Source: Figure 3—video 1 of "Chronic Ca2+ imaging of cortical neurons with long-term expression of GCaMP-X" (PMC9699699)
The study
The authors test GCaMP-X, a version of the calcium sensor GCaMP with an added apocalmodulin-binding motif designed to prevent unwanted binding to the cell's own calmodulin targets. They follow calcium activity and neuron shape over weeks, in culture and in mouse cortex, and compare GCaMP-X with conventional GCaMP.

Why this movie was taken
It is one time point in a series of recordings of the same type of culture from day 3 in vitro onwards. Cortical neurons from newborn mice were infected on day 0 with AAV carrying GCaMP6m-XC (the cytosolic version) under the neuronal Syn promoter, and filmed on day 28 in vitro (DIV 28). No stimulus is described; the activity is spontaneous. Green is the sensor, brighter when calcium rises; the grey image appears to be transmitted light. Single panel, confocal, live-cell chamber at 37°C and 5% CO2. The field is 631 × 631 µm (512 × 512 pixels, about 1.2 µm per pixel). Acquisition was at 1–5 Hz according to the methods; the video plays at 60× speed. No clock is printed.

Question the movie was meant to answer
What spontaneous calcium activity do the sensor-expressing neurons show after four weeks in culture, how does it compare between cells, and what do the cells and their neurites look like?

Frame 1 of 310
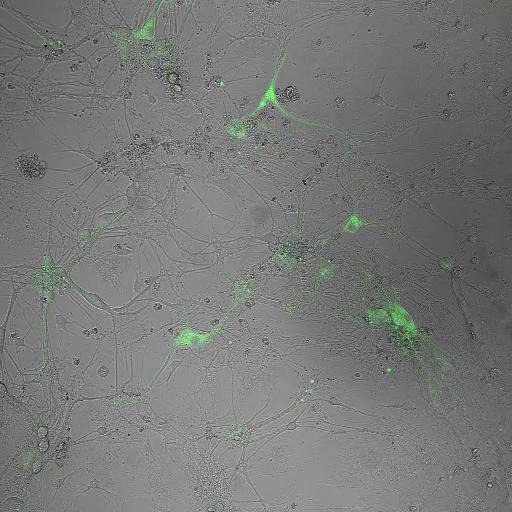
This is a four-week-old network of mouse cortical neurons, wired together without outside input. In such cultures, synaptic excitation typically recruits neurons into shared bursts. Spikes open voltage-gated calcium channels, NMDA receptors add further entry, and pumps and exchangers then clear the calcium over a second or more. GCaMP6m-XC in the cytosol brightens as calcium binds its calmodulin domain. Its added motif is meant to stop that domain from engaging the cell's own calmodulin targets, such as L-type channels, so that weeks of expression should not distort signalling or growth. The recording asks whether these neurons still fire spontaneously, whether they do so together, and whether they keep healthy processes.

At this moment a minority of cells carry clear sensor signal, and one frame cannot separate high calcium from high expression. A neuron with three tapering processes is filled out into its dendrites, and the small polygonal neuron shows a dimmer centre, consistent with a sensor kept out of the nucleus. Other somata sit in clumps joined by neurite bundles, several only faintly lit, so the network is probably between bursts. Granular, rounded remains suggest some cells have died, and bright beads along one process may be varicosities or early degeneration.

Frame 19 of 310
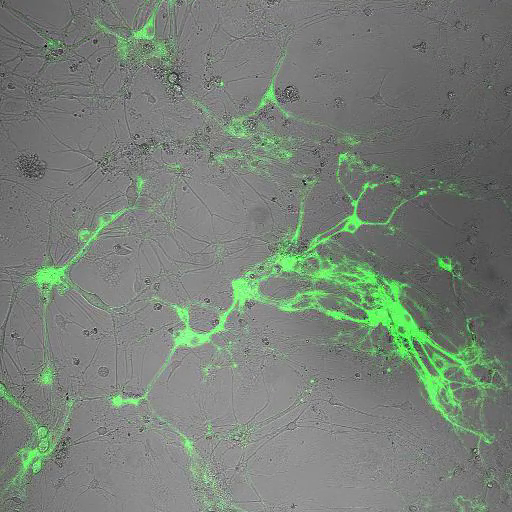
The network fires in synchronous bursts: most sensor-bearing clusters brighten together from a quiet baseline, return to it, and then light up again in nearly the same pattern, about 12 frames apart. Such repetition suggests recurrent excitation through fixed connections, ended probably by synaptic depression and calcium-activated potassium currents.

Fine neurites flare early and fade first, probably because their high surface-to-volume ratio lets calcium enter and clear quickly. Somata and thick dendrites hold signal longer, and the small polygonal neuron shows its dim nucleus again when it is not saturated, so the sensor still looks nuclear-excluded. The three-process neuron stays near rest for the first burst's opening two frames, while the lower and left groups are already lit, then fills out as the whole network peaks and outlasts the fine neurites. In the current burst it is again still dim, so it is probably recruited late.

Many cells carry sensor but were nearly invisible because resting calcium was low. The beaded process and the cell group at its end barely respond in either burst, which could mean degeneration or simply a group that was not recruited.

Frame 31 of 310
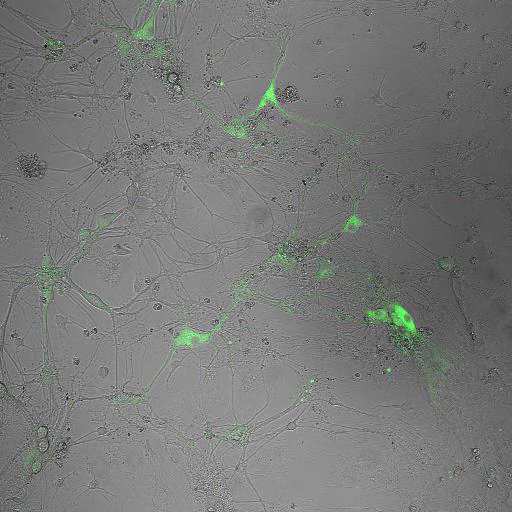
The neurons fire a second wave before the first has cleared, then return to rest. The mesh of fine neurites half dims and the left group fades, and one frame later these and the upper clump brighten again. Reignition while somata are still loaded shows that the network had not become refractory. Signal then fades from fine neurites first, thick dendrites next and somata last. This matches clearance limited by surface-to-volume ratio. The large somata in the dense cluster are among the slowest to fade, through a bigger calcium load, weaker extrusion or more sensor, which also keeps them longer above the display's ceiling.

The three-process neuron sits out the first wave, although a cell beside one of its processes brightens strongly during it. It then fills its dendrites and a long thin process within two frames of the second wave's start. Late joining in two bursts favours a consistent lag, perhaps because weak or indirect input needs repeated drive.

Dim nuclei are masked at the peak, probably by saturated or out-of-focus cytosol, and reappear as signal falls, so the sensor still looks cytosolic. The network is quiet when the earlier spacing would have predicted another burst, so that spacing is not a fixed rhythm.

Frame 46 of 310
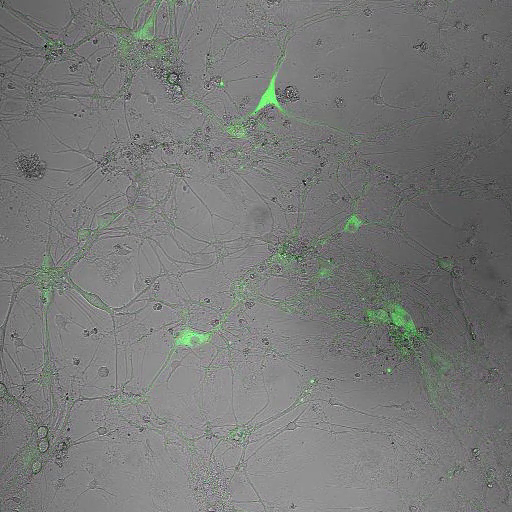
The network fires another synchronous burst and is nearly back to rest. Sensor-bearing cells stay quiet until a rise, complete within about three frames, lights somata, dendrites and fine neurites across the field. So fast a spread fits synaptic recruitment better than a slow calcium wave. Clearance takes roughly seven frames: fine neurites dim first, then thick dendrites and somata.

The three-process neuron is among the first to fill this time, out along its long process while the polygonal neuron is still rising, so the consistent lag I proposed does not hold. It may join late only in some bursts. It does clear slowly, with its soma still above its earlier level. The large multipolar neuron keeps bright dendrites after the dense cluster has dimmed, so decay order varies between cells, perhaps through prolonged spiking or different extrusion.

A cell group below the multipolar neuron, left out of the earlier bursts, now lights strongly, and the beaded process that leads from it lights for two or three frames. That process still carries calcium signals, so its earlier silence probably reflected missing recruitment rather than degeneration. The small polygonal neuron and one below the dense cluster keep dim nuclei even near the peak, strengthening the case for nuclear exclusion.

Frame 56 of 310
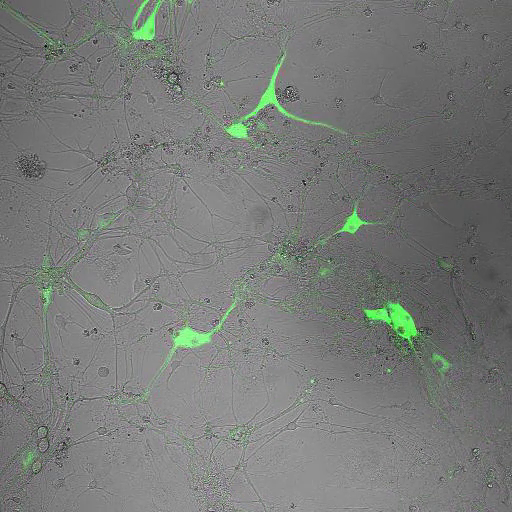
The network fires another shared burst from a quiet baseline, and by the current frame its neurons are clearing the calcium. Fine neurites in and around the dense cluster brighten first, while the small polygonal neuron has barely begun to rise and the three-process neuron is still near rest. Within about two more frames their somata and long dendrites light too. Early neurite signal fits synaptic and axonal calcium entry into thin processes, with somata filling more slowly because of their volume or because they start spiking later. The polygonal neuron fills one frame after the neurites, and the three-process neuron's long dendrites one frame after that, so some of its delay is the ordinary lag of somata behind neurites and some is its own.

Clearance again runs inward: fine neurites are nearly dark, but the dense cluster's large somata, the multipolar neuron and the three-process neuron with its neighbour stay bright, some out into their proximal dendrites. The neuron below the dense cluster keeps a dim nucleus throughout, again favouring nuclear exclusion. Dendrites remain smooth and continuous at peak, with no beading visible in these cells.

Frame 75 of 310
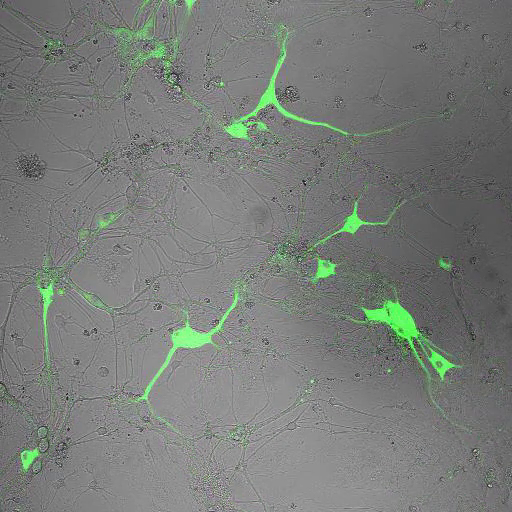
The neurons finish clearing the last burst, rest for at least ten frames, then fire together again. Most somata are near baseline within about four frames, while the three-process neuron's soma dims a little later, again clearing slowly. No cell visibly flares alone during the pause, so detectable calcium entry is largely confined to network bursts, though single spikes could be missed. The pause probably reflects recovery of vesicle stores and of excitability.

The next burst then fills somata, dendrites and a mesh of fine neurites within about two frames. This mesh links the dense cluster to neighbouring clumps, a plausible route for shared excitation. The polygonal neuron is fully lit with the mesh, but the three-process neuron lags: its soma climbs over two frames and its upper dendrite fills last, as the mesh is already fading. Its late recruitment therefore recurs.

By now the mesh is dark, but somata and thick dendrites stay bright. Smaller cells beside the dense cluster are still lit; late in the previous burst they had already dimmed while the large somata stayed bright, suggesting that large somata clear last. The cell below the cluster keeps its dim nucleus.

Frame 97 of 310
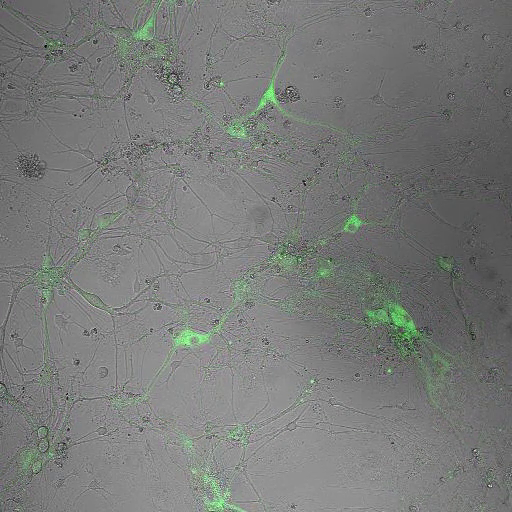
The neurons clear the burst and rest for about fifteen frames, then calcium rises in one local group of processes. Within four frames most dendrites and the cell below the dense cluster are nearly dark, while the somata of the three-process neuron, the multipolar neuron and the dense cluster fade last. With calcium low, the multipolar and polygonal neurons show dim nuclei again, as expected of a cytosolic sensor.

Through the pause, the neurite mesh and dense cluster brighten slightly and gradually. This could be sparse, unsynchronised firing as excitability returns, or recovery from a post-burst dip in calcium, though the change is small.

A patch of thin processes below the multipolar neuron, dark four frames earlier, is now strongly lit while the somata elsewhere stay near rest. Calcium entry can therefore be local, which qualifies my view that it is largely confined to shared bursts. It may be the start of the next burst, spreading from there, or an event that stays local.

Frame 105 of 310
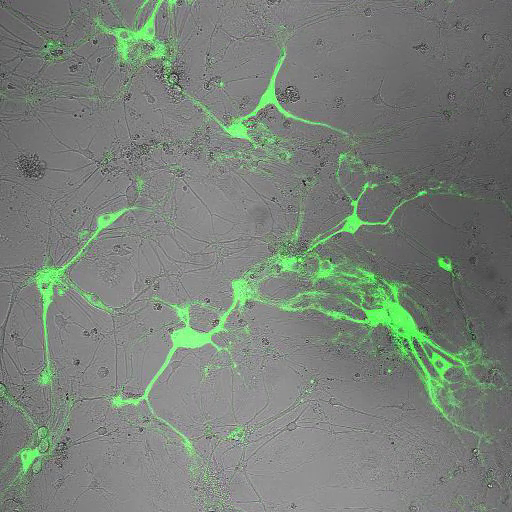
The network fires a full burst, then a second before the first has cleared. The local activity below the multipolar neuron was followed one frame later by calcium rises in most clusters, so it was probably the burst's start. The three-process neuron stays dim while the polygonal and multipolar neurons are lit, then fills to its long thin processes within two frames, so its late recruitment recurs in some bursts.

About four frames later, fine neurites are nearly dark while large somata still hold calcium. Then the neurite mesh and dendrites relight together in one frame, with the starting patch only weakly active, so this reignition may begin elsewhere. Excitability and transmitter stores evidently need not recover over a long pause. In disinhibited cortical cultures, closely spaced bursts have been modelled as synaptic facilitation outlasting depression (PMC3795681), and residual calcium could act that way here.

The cell group beside the patch and its beaded process light strongly in the first burst but not in the second, so this group is recruited selectively rather than being inert. The cell below the dense cluster keeps its dim nucleus.

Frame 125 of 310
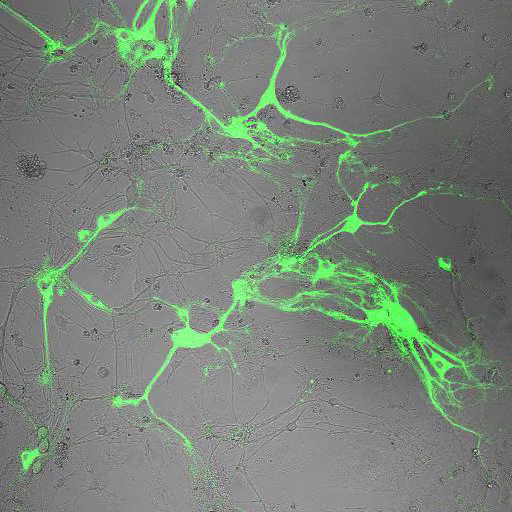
The network clears the paired bursts, rests briefly, then fires again, and this burst begins in the lower part of the culture. In the second burst of the pair the three-process neuron's dendrites barely refilled while the mesh and upper clump did, another partial recruitment. Within about three frames of that burst the fine neurites are nearly dark; by seven only a few somata hold calcium, and dim nuclei reappear in the polygonal neuron and dense cluster, as expected of a cytosolic sensor.

Calcium then rises first in the processes below the multipolar neuron, in the left and lower-left groups and in the mesh around the dense cluster, while the three-process neuron and upper clump stay near rest. One frame later both of these are lit out to long processes, and by now the lower-left neurites and the starting patch are already fading. That order fits fast synaptic relay between groups, so the three-process neuron's variable lag may depend on where each burst starts. The patch has risen ahead of the upper groups before several bursts, suggesting a recurring initiation zone, though the lower-left group or the mesh could have led.

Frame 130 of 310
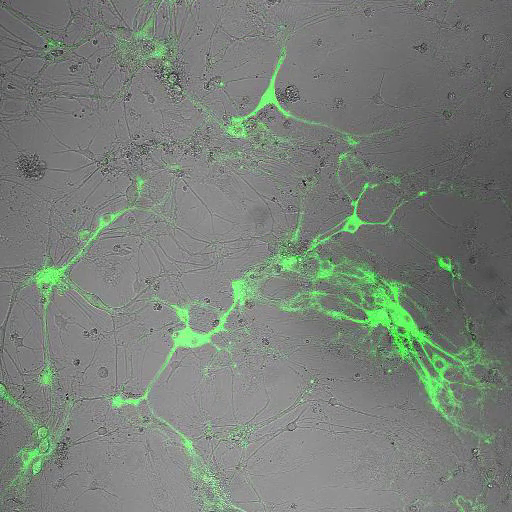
The network again fires a second burst before clearing the first, and this one also appears to begin in the lower part of the culture. Clearance is steep at first: within two frames of the peak, most fine neurites are dark, and three frames later calcium remains mainly in the largest somata and the three-process neuron's soma and proximal dendrites.

Within one more frame, calcium returns to the mesh around the dense cluster, the multipolar neuron, the patch below it and the lower-left group. The upper clump, strongly lit in the previous burst, is only starting to rise, and the three-process neuron has regained little signal beyond its proximal dendrites. Its soma never cleared, so only its dendrites can show the delay. This is compatible with a lag that depends on where a burst starts, though one frame cannot identify the initiating cells.

Around the cell below the dense cluster, neurites are bright while its soma is still only moderately lit, as expected if thin processes fill first. A second closely spaced pair suggests that recovery is partial but sufficient, perhaps because depression varies between synapses.

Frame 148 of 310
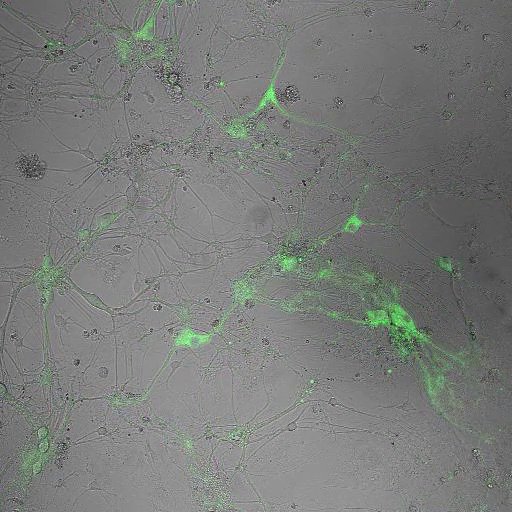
The second burst of the pair reaches the whole network, the neurons clear it and rest for several frames, and calcium then begins to rise again. The three-process neuron, only partly lit when this burst began below it, fills out to its long thin processes within three frames, by which time the patch below the multipolar neuron has already lost its fine-neurite haze. This again fits synaptic relay upward.

Three frames later calcium remains mainly in the largest somata. The cell below the dense cluster has nearly dimmed by then, so its smaller soma probably clears faster, and its dim nucleus was still visible at the peak. The three-process neuron's soma is among the last to fade.

After this pair the network does rest, which fits cumulative synaptic depression or potassium conductance. Now the mesh around the dense cluster brightens while its somata gain little, probably axonal and synaptic calcium entry ahead of strong somatic firing. Whether this becomes a full burst is not yet clear.

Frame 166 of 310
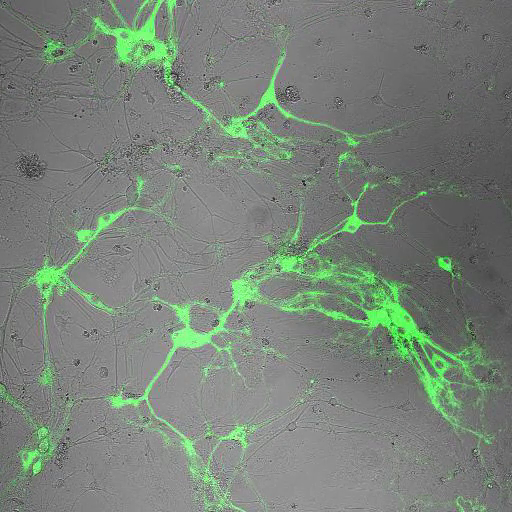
The faint mesh activity becomes a full network burst; the neurons clear it, rest, and then fire another. Within three frames calcium fills somata, dendrites and neurites in most groups, out to the long thin process of the three-process neuron. Three frames later only somata and some thick dendrites hold signal, and by six the three-process neuron is the brightest cell, again among the slowest to clear. No second burst is visible before rest, so closely spaced pairs are one firing mode, perhaps depending on how deeply each burst depletes transmitter.

The current burst recruits the cell group beside the patch below the multipolar neuron, which stayed faint at the last burst's peak, while the three-process neuron's long process is only partly lit. This fits an upward-moving burst caught early, though variable recruitment could also explain it. The polygonal neuron and the cell below the dense cluster keep dim nuclei, and dendrites look continuous and reach the same targets in both bursts.

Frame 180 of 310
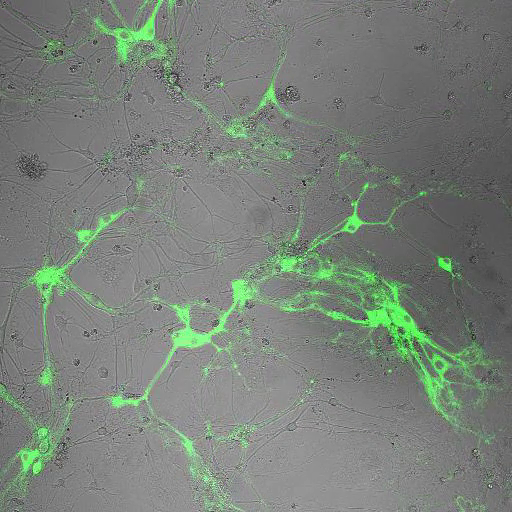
The network completes its burst, rests briefly and fires again, with some neurons repeatedly joining late. As the earlier burst peaks, the three-process neuron fills its long thin processes and a star-shaped cell in the mesh beside the dense cluster brightens after its neighbours. Within three frames of that peak the mesh is dark and calcium remains mainly in large somata; the three-process neuron's soma again clears among the last.

After a rest of roughly five frames, a small, brief event lights the upper clump, with weaker signal in the polygonal neuron and the neurites by the dense cluster, and falls back within a frame. Processes below the dense cluster and in the patch then rise, and the full burst follows. The upper event may have triggered that burst or be independent of it, which weakens a simple upward-relay account: activity can arise at either end of the culture.

The burst lights the dense cluster, multipolar neuron and lower-left group, while the three-process neuron, the star-shaped cell and the group beside the patch are only weakly lit. They probably need input from already active cells, or start from a lower excitability. Dim nuclei persist in the polygonal neuron and the cell below the cluster.

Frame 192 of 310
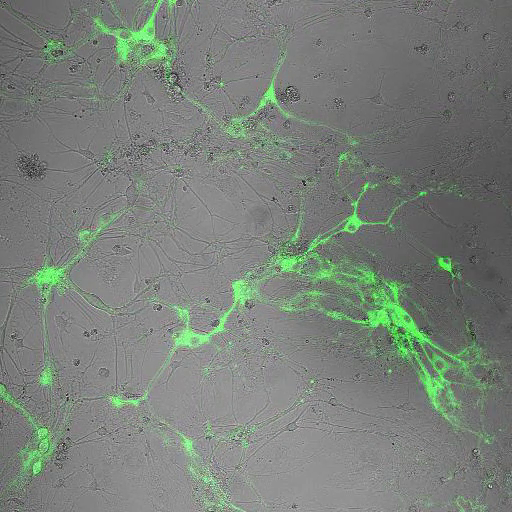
The network finishes one burst, rests for about six frames with no sign of a build-up, and fires again within two frames. Two frames into the earlier burst, the cell beside the three-process neuron brightens strongly and the multipolar neuron's soma and lower dendrite fill, while the three-process neuron gains little and does not reach the strong fill of earlier bursts. Recruitment strength, not just timing, therefore varies between bursts.

Two frames later almost all neurites are dark. The multipolar soma and the small polygonal soma stay bright while the dense cluster's larger somata have mostly dimmed. My claim that large somata clear last is therefore too simple; spike number, extrusion and sensor level probably matter too.

In the new burst, the mesh, dense cluster and upper clump are lit, but the multipolar soma still shows a dimmer nucleus and the chain of cells on the left is only weakly lit. That fits a burst caught while somata are still filling, or weaker recruitment. The abrupt start shows that visible mesh build-up is not required beforehand.

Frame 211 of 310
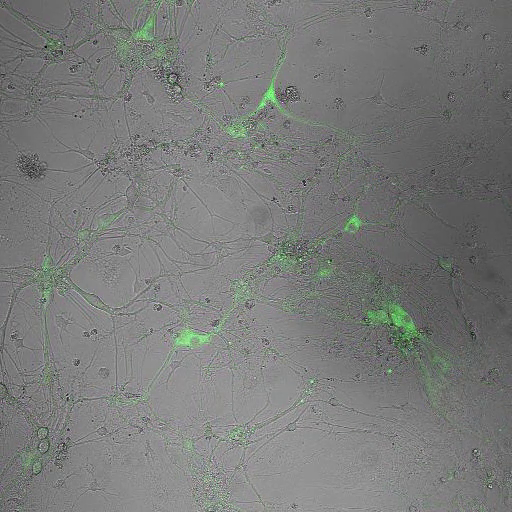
The network completes its burst, clears it within about nine frames and then rests. Earlier I could not tell partial filling from weak recruitment in this burst. Filling accounts for most of it: three frames on, the multipolar neuron's nucleus is masked by bright cytosol, cells of the left chain light, and the three-process neuron fills its long thin process. That neuron's weak response last time was therefore temporary, perhaps because its inputs were depressed. Meanwhile the haze of fine neurites below the multipolar neuron is already fading.

Three frames later nearly all fine neurites are dark, while somata and some thick dendrites hold calcium. The cell below the dense cluster, with its dim nucleus, then fades before the cluster's large somata.

The dim glow left in the large somata and three-process neuron barely changes over the last six frames, so it probably reflects resting calcium and sensor level rather than unfinished clearance. The beads on the beaded process stay steady throughout, consistent with sensor aggregates or autofluorescence.

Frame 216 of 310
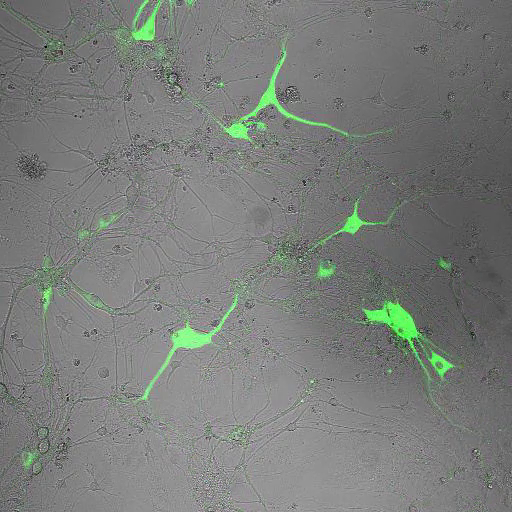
The network fires another full burst straight from rest, and the three-process neuron again joins late. Within one frame calcium fills the mesh around the dense cluster, the multipolar neuron, the polygonal neuron and the lower-left group, while the three-process neuron stays near rest and the upper clump is only partly lit. One frame later both are filled, and the star-shaped cell in the mesh has joined as well. That order again suits relay from lower groups, though several sites light too close together to name a starter.

The haze below the multipolar neuron fades first. The mesh then thins and goes dark within two frames, so its calcium entry has probably stopped, while somata and proximal dendrites still hold signal. In the upper clump one soma and its processes outlast their neighbours.

The cell below the dense cluster lights after the neurites around it and keeps a dim nucleus. It stays bright now, so its early fading in previous bursts is not fixed.

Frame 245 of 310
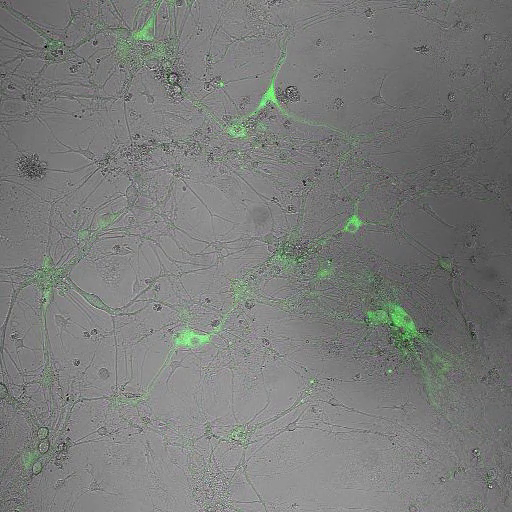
The neurons clear the burst within five frames, then rest for about 24 frames without a full burst, the longest pause so far. Early in the rest a faint, brief event lights the upper clump, the polygonal neuron and neurites of the dense cluster for one or two frames, leaving the left groups and the patch below the multipolar neuron silent. Local excitation can evidently arise here and die out, perhaps because depression or potassium currents still keep the network below its ignition point.

Across the pause, baseline calcium also creeps upward. The dense cluster, the multipolar soma and the polygonal neuron brighten together by about a fifth on the display scale, and the three-process neuron's soma follows once it has cleared, all far short of burst level. A smooth rise shared by separate cells fits recovery from a post-burst dip, probably as potassium currents relax and the membrane depolarises. Sparse firing returning below the frame rate could add to it. The glow I called resting calcium is therefore not a fixed level, and it depends on time since the last burst.

The polygonal neuron's dark nucleus stands out inside its brightening cytosol, so the sensor still looks nuclear-excluded. A higher baseline may bring the network closer to firing, but no burst has started.

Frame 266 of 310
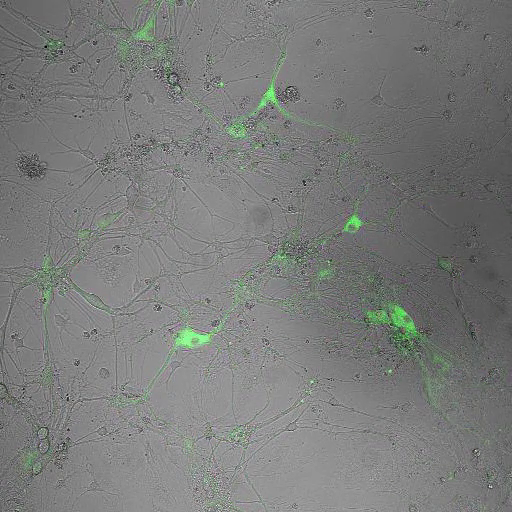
The long rest ends in a burst across the whole network. The neurons clear it and fire again about twelve frames later, but this second burst recruits the network unevenly. In the first, calcium rises in the lower and left groups and the mesh before it fills the upper clump and the three-process neuron's long processes. Four frames after the peak, the three-process soma and one upper-clump cell still hold signal while the dense cluster is near baseline and the multipolar neuron is dimming, so the upper cells probably fired later or longer.

The second burst starts below: the patch under the multipolar neuron and processes below the dense cluster light one frame before the rest. The mesh, dense cluster, multipolar and polygonal neurons then light strongly while the upper clump and three-process neuron stay weak. Four frames later the lower somata are still loaded, as is the three-process neuron's neighbour, yet the three-process neuron is near rest. Since it usually clears slowly, it probably never filled: its inputs may still have been depressed, or its potassium currents active. Late appearance and failed recruitment are thus separate outcomes.

The multipolar soma is still clearing, so the network has not fully reset.

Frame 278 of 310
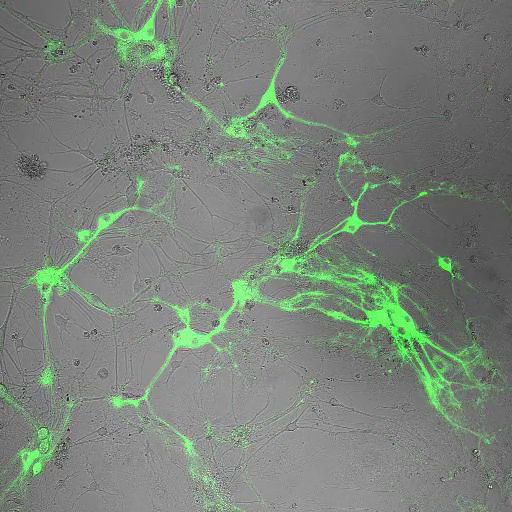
The network fires two full bursts about eleven frames apart, and the groups that missed the last one now take part. The first begins while the lower somata are still loaded from that weak burst, and it fills the three-process neuron and upper clump at once, out into long processes. Their earlier weak response was therefore temporary. Having spiked little, they probably entered this burst with less potassium current or synaptic depression. Two frames in, the left groups and the mesh briefly dim and relight, so drive is renewed within the burst.

As it ends, the mesh and finest neurites thin first, and two or three frames later calcium remains mainly in somata and short proximal dendrites. The cell below the dense cluster stays bright then, with its dim nucleus, but is nearly dark two frames on while the cluster's larger somata still hold signal.

The new burst is probably caught early: fine neurites are bright, yet nuclei remain visible in the polygonal neuron and dense cluster, and the star-shaped cell and the cell below the cluster are only part filled. The three-process neuron's soma still holds calcium from the last burst and its upper dendrite is dark, so it again trails the mesh. Filling at once in one burst and trailing in the next, it has no fixed place in the order.

